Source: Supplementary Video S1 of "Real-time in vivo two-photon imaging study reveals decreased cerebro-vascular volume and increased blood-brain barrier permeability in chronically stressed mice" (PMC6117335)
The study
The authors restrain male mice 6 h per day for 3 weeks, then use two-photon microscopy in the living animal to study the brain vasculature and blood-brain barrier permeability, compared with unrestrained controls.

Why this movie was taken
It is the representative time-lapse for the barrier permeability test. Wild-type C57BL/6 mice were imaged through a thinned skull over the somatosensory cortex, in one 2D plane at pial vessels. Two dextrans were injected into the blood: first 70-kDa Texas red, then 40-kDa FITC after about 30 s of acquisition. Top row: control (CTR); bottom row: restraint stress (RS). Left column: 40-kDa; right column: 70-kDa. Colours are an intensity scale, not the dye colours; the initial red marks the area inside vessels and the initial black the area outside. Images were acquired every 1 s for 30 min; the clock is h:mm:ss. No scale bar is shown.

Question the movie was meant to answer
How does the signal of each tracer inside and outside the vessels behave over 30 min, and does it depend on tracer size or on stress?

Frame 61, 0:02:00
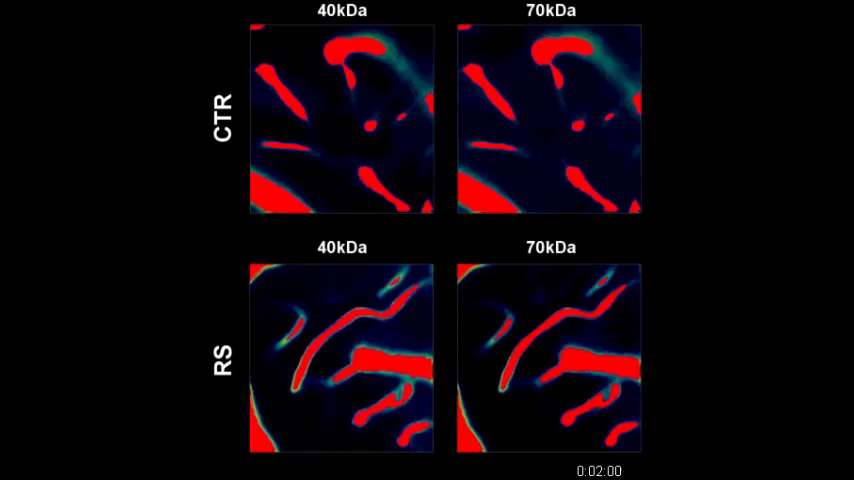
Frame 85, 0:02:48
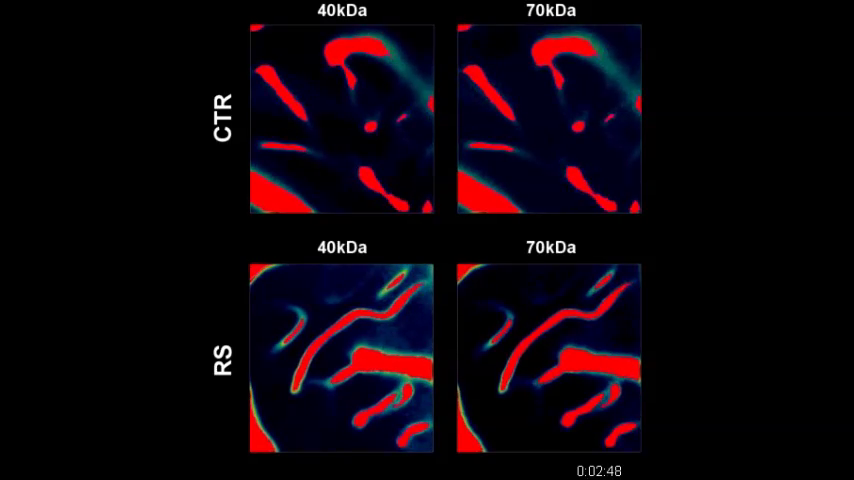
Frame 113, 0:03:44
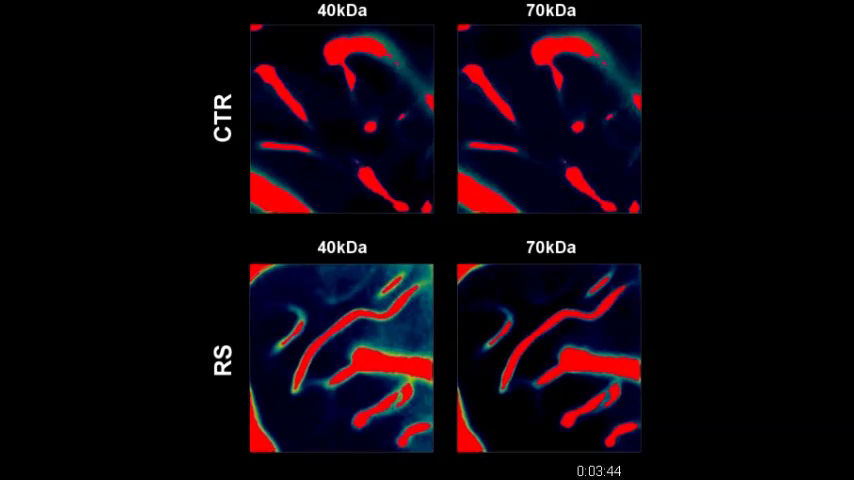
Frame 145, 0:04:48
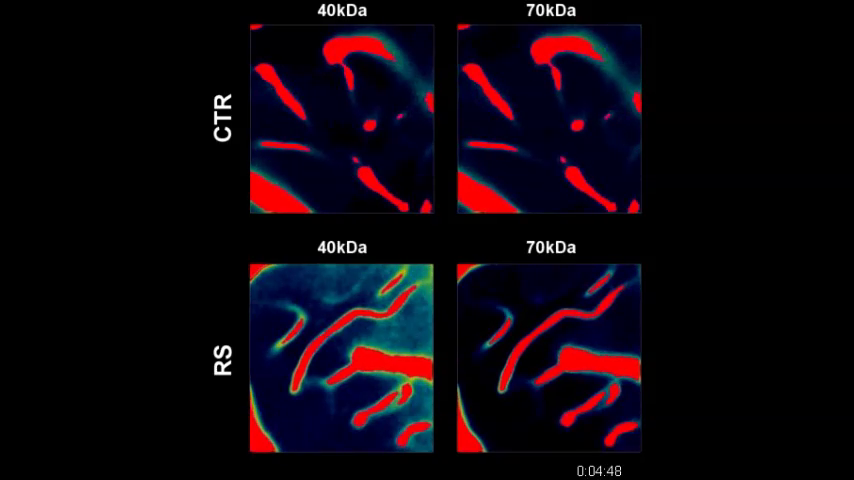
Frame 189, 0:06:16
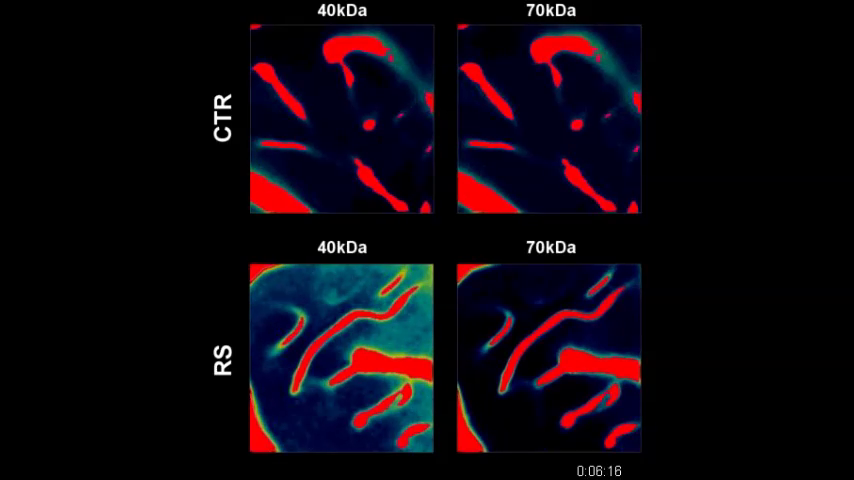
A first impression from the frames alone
The haze appears at one field edge after a lag of one to two minutes, suggesting a remote source. The 40-kDa dextran is in the vessels by 0:00:36, yet haze is doubtful at 0:02:00 and clear only at 0:02:48. It is strongest at the edge and upper corner, and the corner remains among the brightest unmasked areas. In established kinetics, a wall that is already open starts passing tracer as soon as plasma carries it, so signal next to that wall should rise without much delay. The lag and the edge origin therefore suggest that dextran arrives from a vessel or leak site outside the plane or field. A weaker alternative is that the barrier opened after injection or illumination began. If the source is remote, the haze level here would not measure permeability of the vessels in view.

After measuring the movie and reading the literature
Leak haze spreads in from the picture's right
In one stressed mouse, the haze read as vessel leakage starts roughly 40 to 90 seconds after the dye arrives and appears first at the upper right, where the paper's wider image shows green signal just beyond the crop, so part of it probably comes from outside the picture, although leakage from the visible vessels is not excluded.

The tests that would settle the source (raw data, a volume over time, a second bolus, more animals) cannot be run here, and one test that could be run came out mixed. All claims concern one stressed mouse and one crop.

After 40-kDa dextran fills the vessels at 0:32-0:36, tissue signal rises slowly to about 80 s and steeply after. Pixels already above the display floor show the same slow start, so clipping alone does not explain it. Extrapolated onset is about 40-90 s after arrival, mostly shorter than the reader's one to two minutes. The top-right corner is an exception: it climbs almost from arrival, as it would if it lay close to the source.

Spatial order is clear. All 8 strips at the right are detectable by 72-100 s, all 5 at the left only by 116-156 s. Half-rise time follows distance from the right (rho 0.69) and top (0.51) more than from walls (0.27), and a green-channel-only reading agrees. It is not a clean front: a patch inside the right third rises with the edge, and extrapolated onsets are poorly ordered.

The reader's refutation test, wall-first signal, is mixed. Pooled profiles are flat with wall distance. Split by vessel, the nearer zone leads in 13 of 22 bands and follows in 7; the thick vessel is near-first in 5 of 6. The fitted wall slope is 0.44 s/px against 0.70 from the right. Wall-source models give at most 0.33 s/px from the right, so walls alone do not fit; a right-edge source does at about 30 um2/s, faster than brain values quoted in PMC5578736. A mixed source, partly outside the crop, fits best; the fast route is inferred.

Fig 4A gives independent support: the movie is a crop, and green patches lie just above and right of it, entering its top-right corner. Their acquisition time is not stated, and that they are leaked dextran is inferred.

The text read does not report lag, origin or a remote source. The group curve climbs to 30 min, whereas this movie peaks near 10 min. The formula has no stated correction for inflow. For a region like this crop, the constant may not describe only the visible vessels; whether the authors' ROIs were affected is unknown. The control animal here lacks the right-to-left order.

Contamination by nearby vessels or subarachnoid tracer is already recognised (PMC11017501; PMC12543165). This is a new case of a known problem.

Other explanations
1. Leak from the visible walls, stronger or better mixed on the right (about 25%). For: 13 of 22 vessel bands near-first, thick vessel 5 of 6, residual wall slope 0.44 s/px; wall models also give some right-before-left order (264 v 328 s at D 5). Against: pooled profiles flat, right slope too steep, slow first 40 s.
2. Microvessels off the plane beneath the right third (about 10%). For: mid-right patch as early as the edge. This is also remote from the visible walls; no depth data.
3. Barrier opening after injection or illumination (about 8%). For: explains a slow start; the 70-kDa signal also rises after 100 s (0.028 to 0.061 by 600 s), although it was given before imaging. Against: this rise may be FITC bleed-through, which was not separable; late traces diverge (r = -0.48 after 600 s). A remote delayed opening is not excluded.
4. Display or movement artefact as the whole cause (about 2%). Against: unclipped slow phase, two colour readings agree, small drift.
A dural vessel or injured window rim would be a sub-case of the best explanation; untested.

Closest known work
Nearest: PMC11017501 (opened in passages): two-photon stroke study; planes near the meninges include subarachnoid tracer, which entered the leakage measure. Same kind of confound; no arrival order.
PMC12543165 (opened in passages): warns that perivascular ROIs pick up nearby vessels and limits them to 5-15 um. Same caveat; no front.
PMC13661524 (opened in passages): Huntington mice leak in the sub-pial volume, not deeper capillaries. Compatible with a surface source.
PMC6607624 (opened in passages): 40-kDa leakage near rat pial vessels within 5 min after blast; supports a local wall reading.
PMC5578736 (opened in passages): diffusion values.
PMC6117335 (source, opened): same data.
Left as new: a measured upper-right-to-lower-left arrival order in the paper's representative movie, in one animal.

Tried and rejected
My first version said timing does not depend on wall distance; the per-vessel split showed 13 of 22 bands near-first, so this was withdrawn and the probability lowered from 70% to 55%. A first combined script gave no output and was split. Absolute-threshold onset was set aside because bright areas cross it earlier. T15 does not separate a lag from a linear wall source. A single thin edge front was rejected. Literature searches on ultrasound leakage and dural leakage gave nothing closer.

